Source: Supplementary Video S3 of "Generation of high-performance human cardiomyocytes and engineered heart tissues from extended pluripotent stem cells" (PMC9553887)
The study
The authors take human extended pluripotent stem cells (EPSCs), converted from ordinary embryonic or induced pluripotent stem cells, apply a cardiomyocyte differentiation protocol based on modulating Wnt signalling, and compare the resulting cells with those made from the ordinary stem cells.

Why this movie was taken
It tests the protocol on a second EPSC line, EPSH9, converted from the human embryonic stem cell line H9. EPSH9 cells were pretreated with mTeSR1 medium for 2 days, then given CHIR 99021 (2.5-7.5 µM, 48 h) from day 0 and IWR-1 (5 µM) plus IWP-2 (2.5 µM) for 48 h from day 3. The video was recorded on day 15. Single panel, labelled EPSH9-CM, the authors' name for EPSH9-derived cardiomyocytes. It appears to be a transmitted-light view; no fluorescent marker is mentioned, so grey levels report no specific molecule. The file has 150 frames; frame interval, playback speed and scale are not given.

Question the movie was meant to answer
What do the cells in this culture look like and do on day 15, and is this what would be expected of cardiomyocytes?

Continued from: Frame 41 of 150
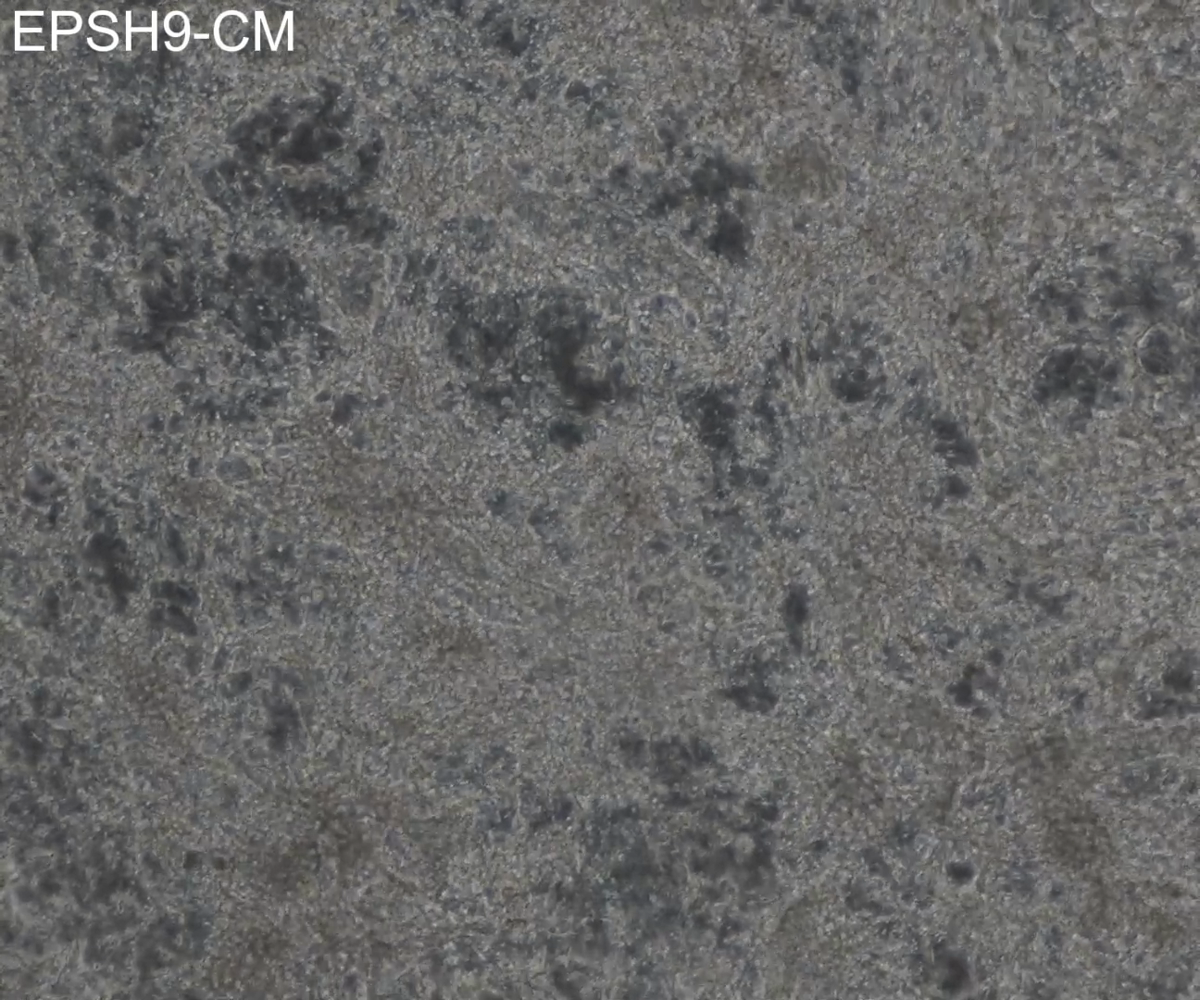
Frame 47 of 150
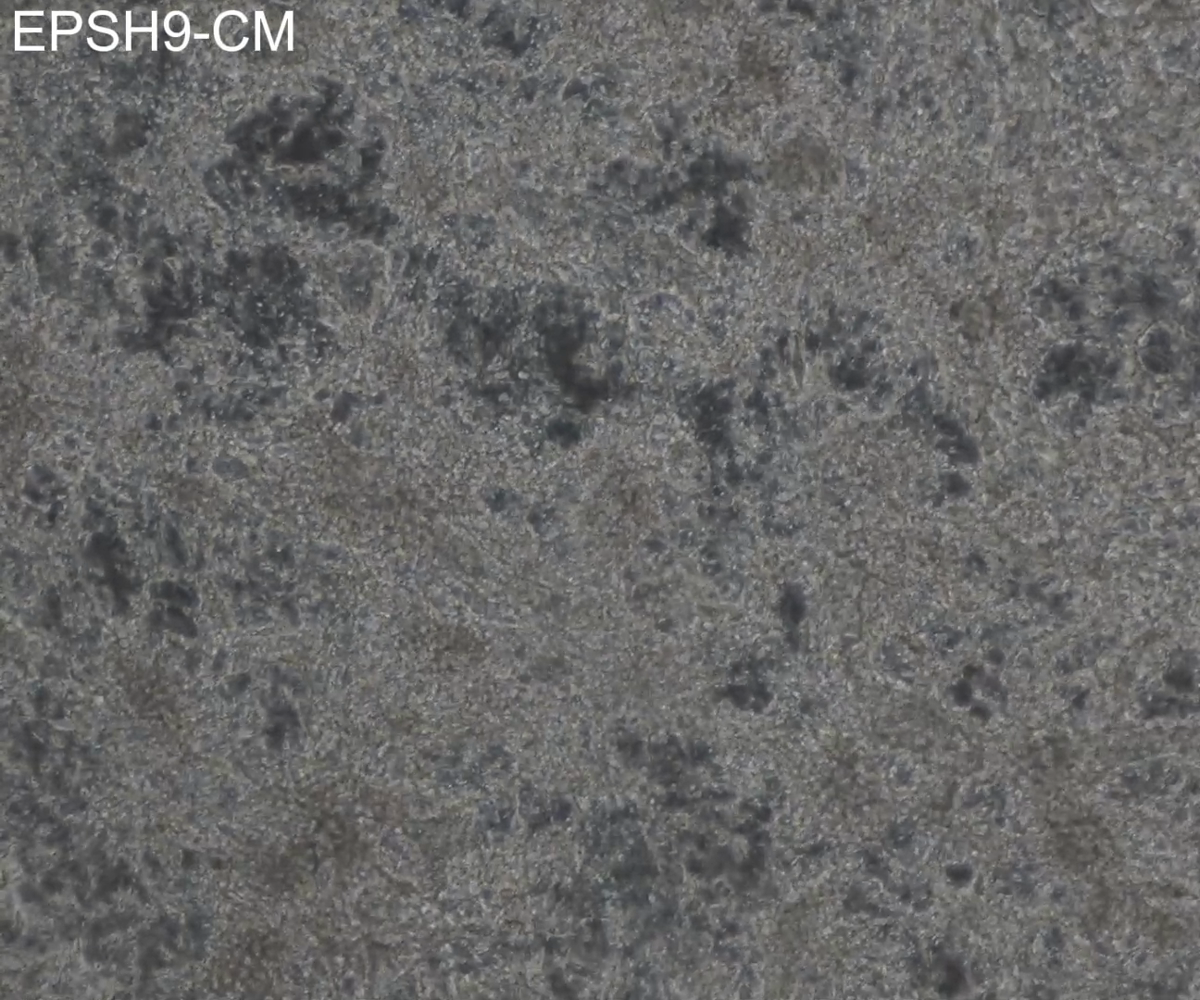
The layer is in the slow tail of its second relaxation, with the release again reaching the left side last. In the lower right, the small elongated clump creeps left, the brownish patch stays diffuse, the dark spots remain apart, and no third pull has begun. The large upper left clumps move toward the middle until about frame 44 and then return.

The upper centre is now letting go. Its dark clump moves back up and opens out, and the clump beside the spindle-like streaks travels up by about 0.8% of the field width while the streaks sharpen. The same streaks cleared late in the first release, so this tissue deforms as part of each cycle, reversing a few frames after the lower right and a few before the upper left. This makes a random height change unlikely as the sole cause.

The graded lag could reflect slow conduction between weakly coupled cardiomyocyte patches, or passive tissue recoiling viscoelastically; without a calcium signal these cannot be separated.

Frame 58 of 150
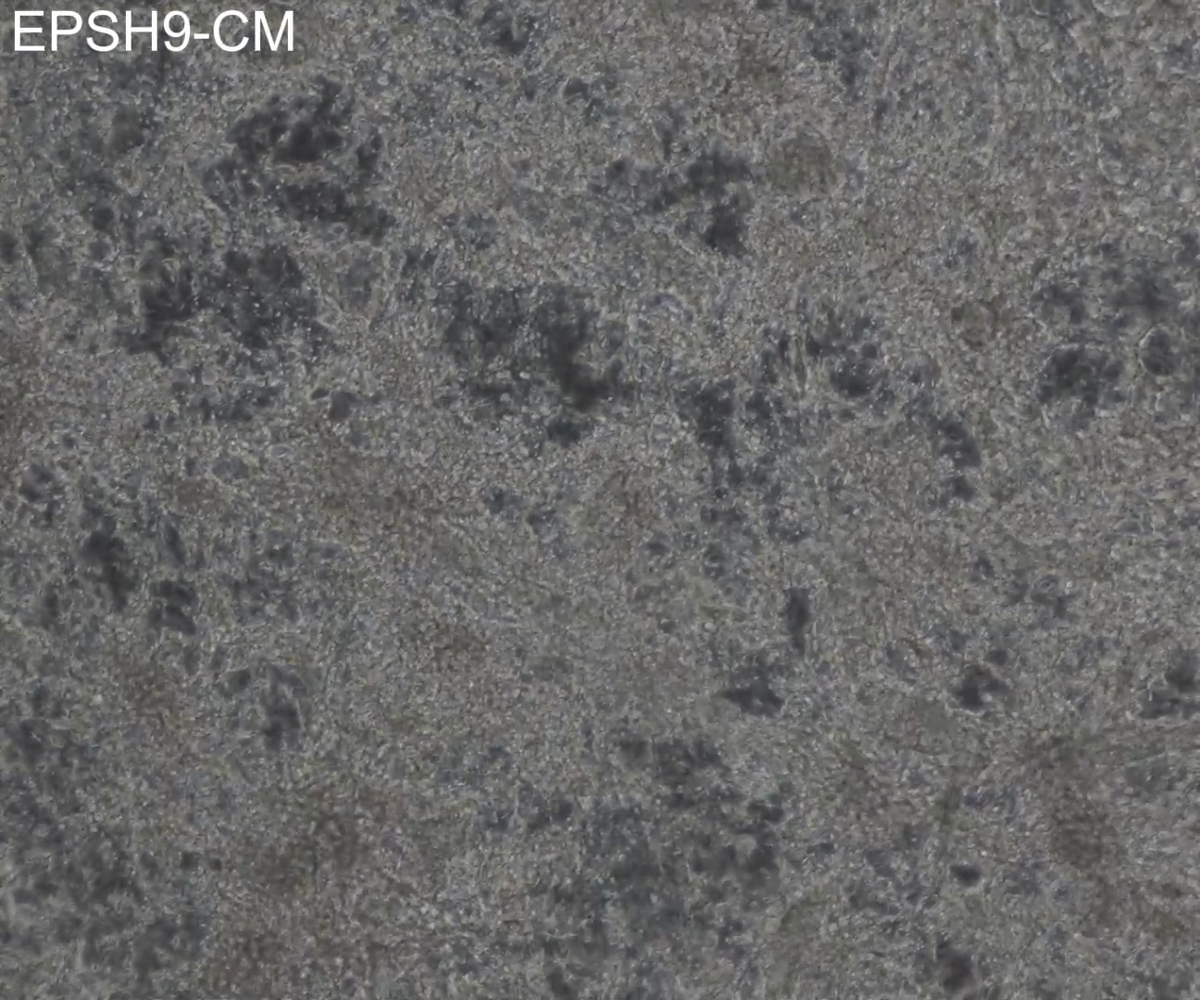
The lower right tissue is contracting for a third time, so the beating now looks like a rhythm. After a slow rightward drift, the brownish patch darkens and extends upward, the open dark spots beside it close into one mass within about two frames, and streaks toward the right edge strengthen. The elongated clump and its lower neighbours again slip right and down just behind. The large upper left clumps drift left until about frame 55, completing their own relaxation while the lower right starts over.

Shortened states appear near frames 15, 36 and 57, so the cycle is about 21 frames. Such recurrence fits an intrinsic pacemaker, with membrane and calcium clocks repeatedly reaching threshold, better than sporadic contractility of non-muscle cells.

In the upper centre, the round brownish feature sharpens again and its dark clump begins to turn back down after rising. This tissue is probably still relaxed and being stretched by the lower right pull.

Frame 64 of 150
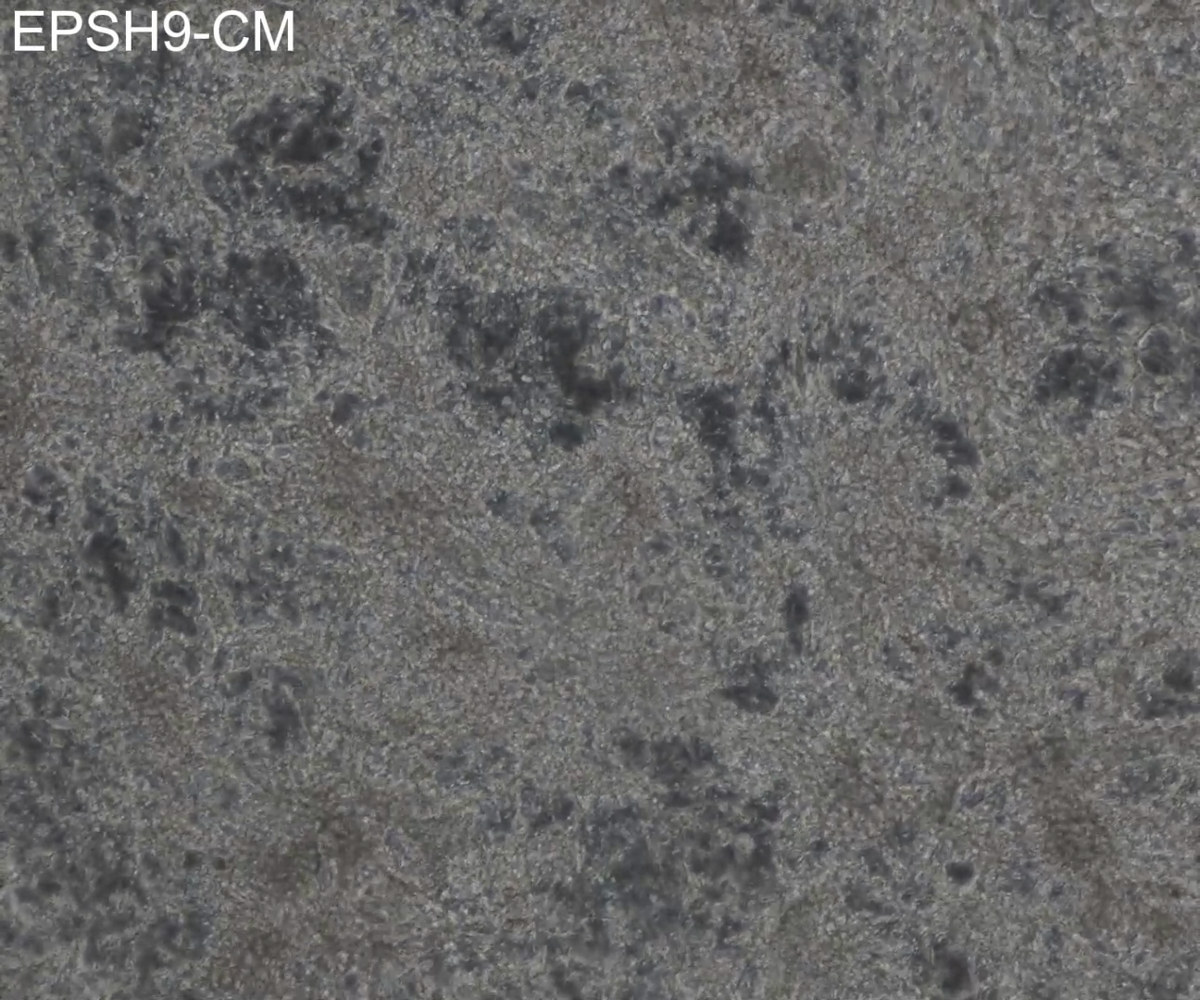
The third contraction is passing from the lower right into the rest of the layer. The compact dark mass opens into separate spots from about frame 59, the brownish patch turns diffuse and the streaks beside it fade. The elongated clump goes right for another two frames before slipping back. Return along the same path after each pull fits calcium removal and elastic recoil in still-attached tissue; this release comes about 23 frames after the last, against 21 for the one before.

The upper centre again draws in as the lower right lets go. Its dark clump moves down and looks more compact, the round brownish feature blurs, and the clump beside the pale streaks is pulled down until about frame 62 and then turns. The large upper left clumps start moving right, toward the middle, shortly afterwards. A third repeat in the same order makes a chance focus change unlikely and ties the whole layer to one cycle. Delayed activation of successive cardiomyocyte patches, or passive rearrangement as each neighbouring pull ends, would both explain it.

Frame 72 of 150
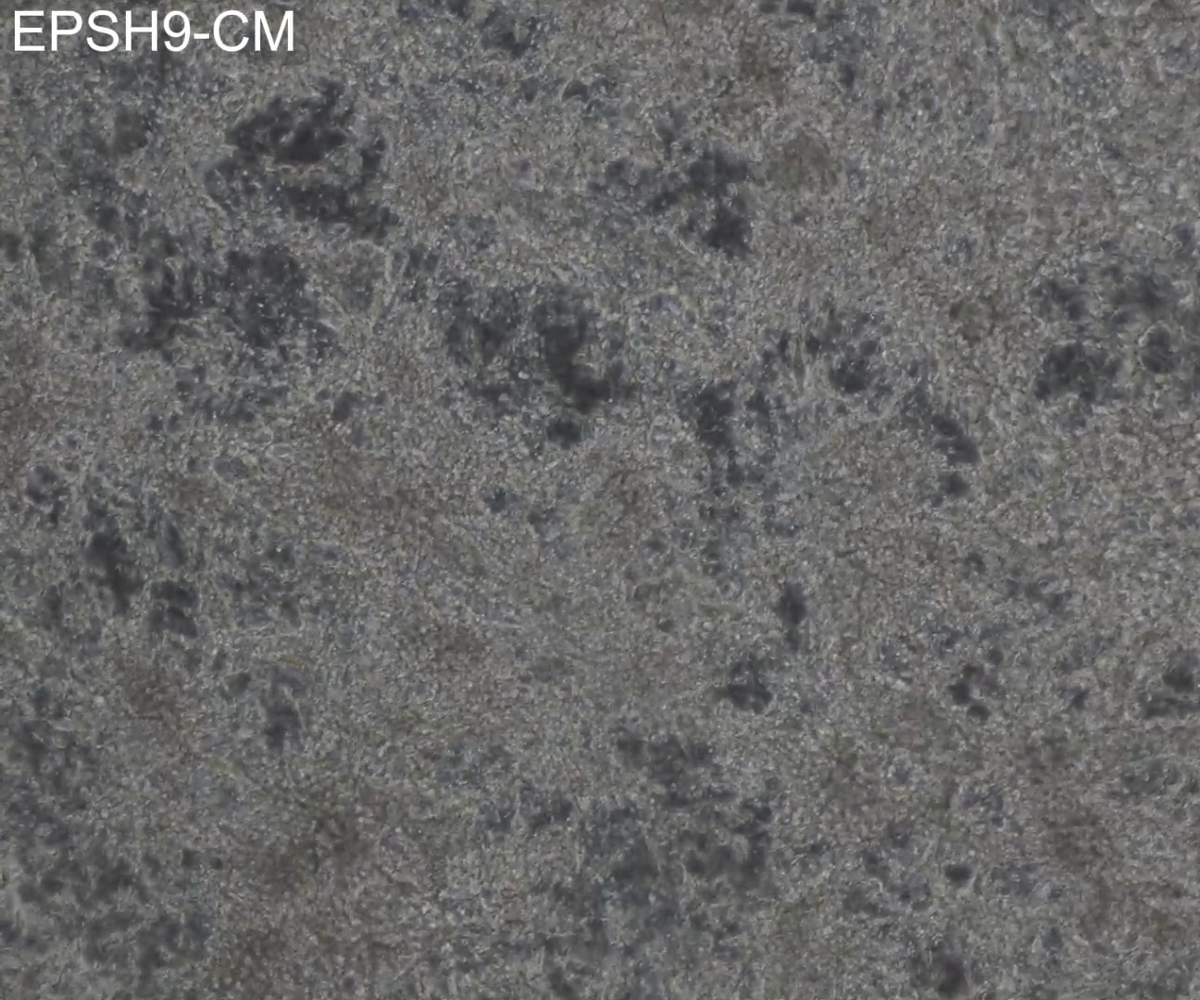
The layer is in the slow tail of its third relaxation, which again ends in the upper left. The small elongated clump and its lower neighbour creep farther left and up, the dark spots beside the brownish patch stay open, and the patch remains diffuse. In cardiomyocytes the lower right would be in diastole: most calcium already removed, titin and stretched matrix finishing the recoil, and pacemaker cells drifting back toward threshold.

The upper centre releases later. Its dark clump moves up and opens out, and the clump beside the pale streaks moves up and spreads as the streaks sharpen. The large upper left clumps go on toward the middle until about frame 68 before turning back, so they draw in while the lower right is already at its longest rest. The repeat at the same phase shows that these regions belong to one mechanical cycle, though delayed excitation and passive viscoelastic recoil still cannot be told apart. If the spacing holds, the next shortened state should come near frame 79 or 80.

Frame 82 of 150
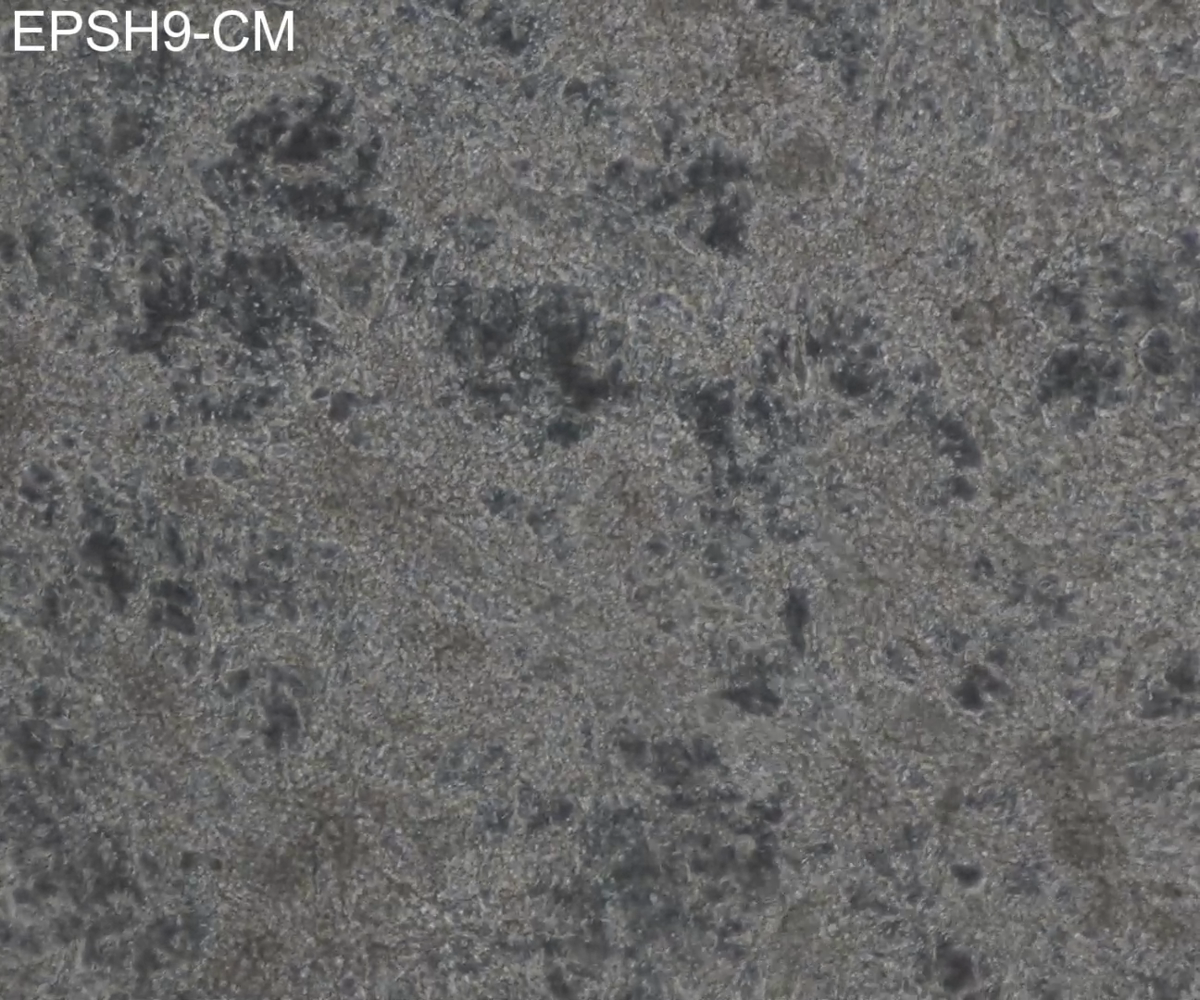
The lower right tissue is contracting for a fourth time, again through the same path. The brownish patch and its streaks strengthen first, peaking about a frame ahead of the dark spots, which close into one mass only at the end; the elongated clump follows later still. This order suggests shortening starts in or near the patch and then takes up slack in, or excites, attached neighbours.

The pull converges: the elongated clump and the clumps above move right and down, whereas a clump near the lower edge moves right and slightly up. Stage motion cannot do this, but myosin-driven shortening in a local cardiomyocyte group would. The large upper left clumps drift left until about frame 80, still relaxing from the previous beat.

The compact state arrives near frame 82, slightly later than the 79 or 80 I predicted, about 24 frames after the previous onset instead of 20 to 22. The rhythm is therefore recurrent but not strictly even; beat intervals also vary in human stem cell-derived cardiomyocytes elsewhere [PMC6773847]. Upper centre, the round brownish feature sharpens again with the pull.

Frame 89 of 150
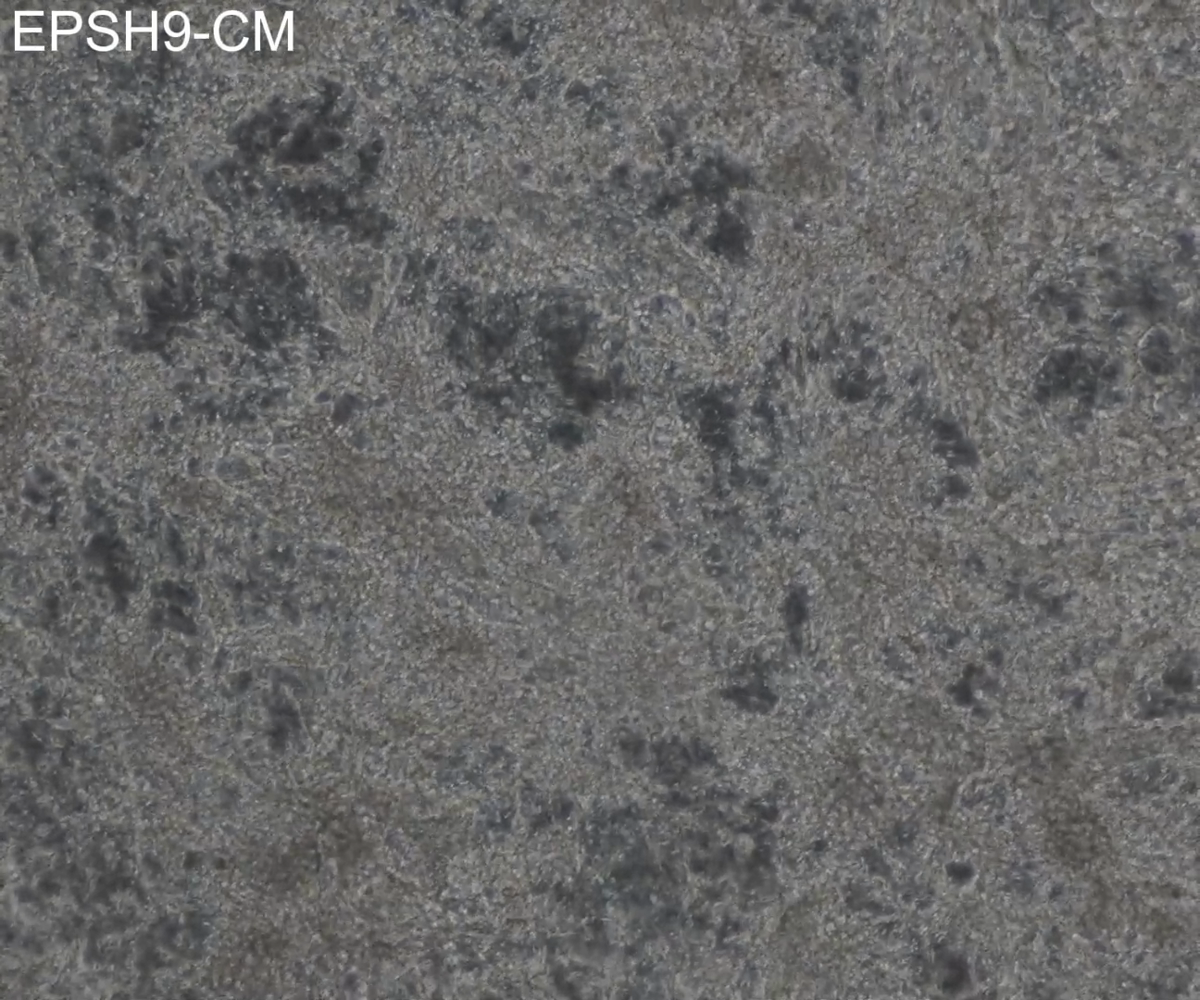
The fourth contraction is releasing in the lower right and moving on through the layer. The lower right stays shortened until about frame 83, then opens over the next few frames: the compact dark mass separates into spots, the brownish patch turns diffuse and the streaks toward the right edge weaken. The clump near the lower edge slips back left. The elongated clump continues right until about frame 85 before returning. A brief hold followed by release would fit cardiomyocyte calcium staying high enough to keep cross-bridges engaged, then falling as SERCA and sodium-calcium exchange remove it.

The upper centre draws in as the neighbouring pull ends: its dark clump moves down and compacts, the round brownish feature blurs, and the clump beside the pale streaks is pulled down to about frame 85 and then turns. By the end the large upper left clumps are moving toward the middle.

This release comes about 23 frames after the third, so spacing has lengthened slightly over four beats while the order across the layer is unchanged.

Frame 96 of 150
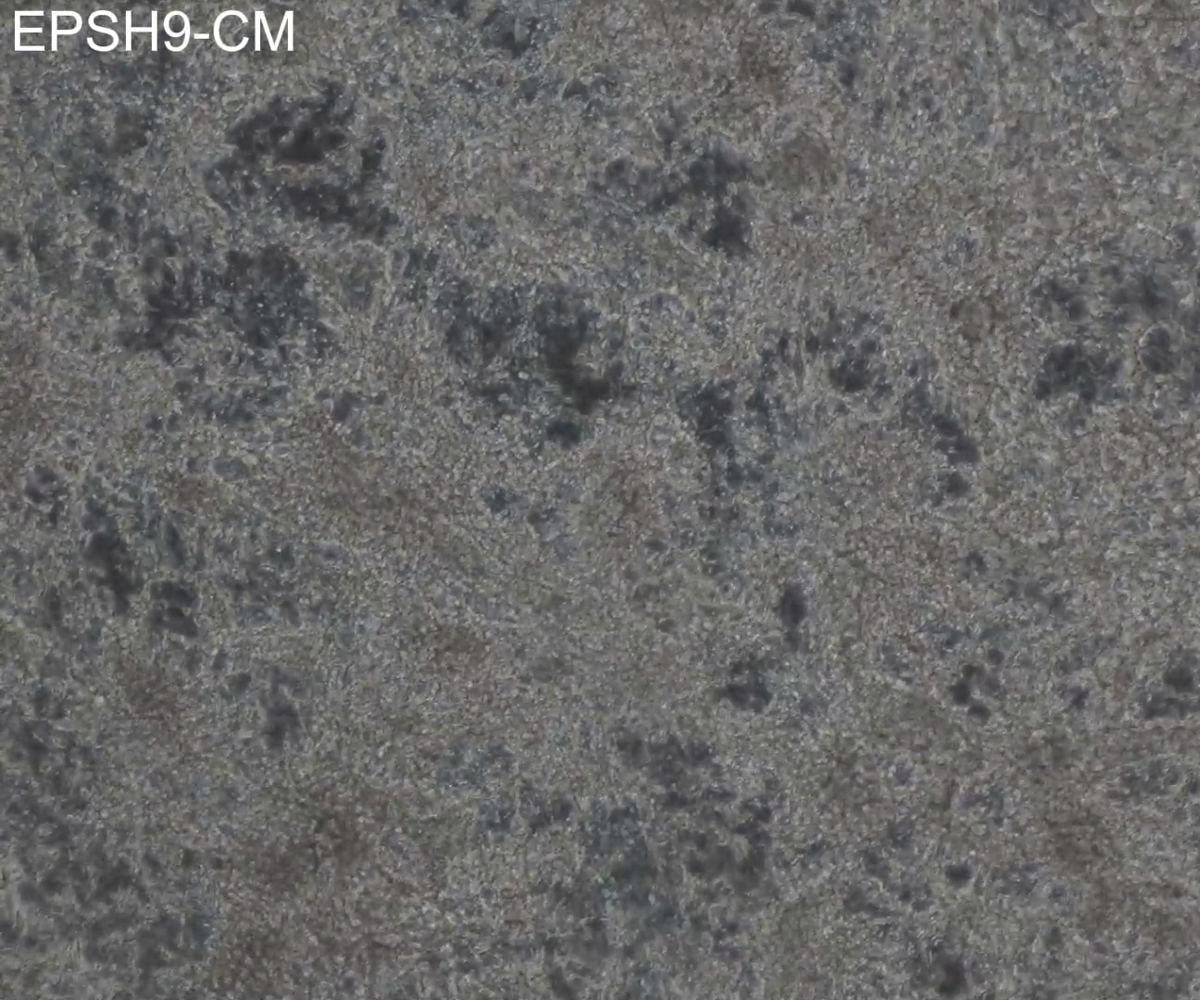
The layer is finishing its fourth relaxation, with most of the movement now outside the lower right. There, the brownish patch stays diffuse and the dark spots remain open, while the elongated clump slips farther left and up. Attached tissue recoils after the contractile group has let go, as expected of a viscoelastic sheet in which titin, matrix and passive cells return stored strain slowly.

In the upper centre, the dark clump moves up by about 0.4% of the field width and loosens, and the clump beside the pale streaks moves up farther as the streaks sharpen. The large upper left clumps are drawn toward the middle until about frame 91 and only then turn back. Elastic recoil from the lower right could account for the elongated clump, but the upper left tissue shortens well after the lower right has opened, so delayed activation of further cardiomyocytes is at least as likely there. No fifth pull has begun. At the recent spacing, the next shortened state should come around frames 103 to 106.

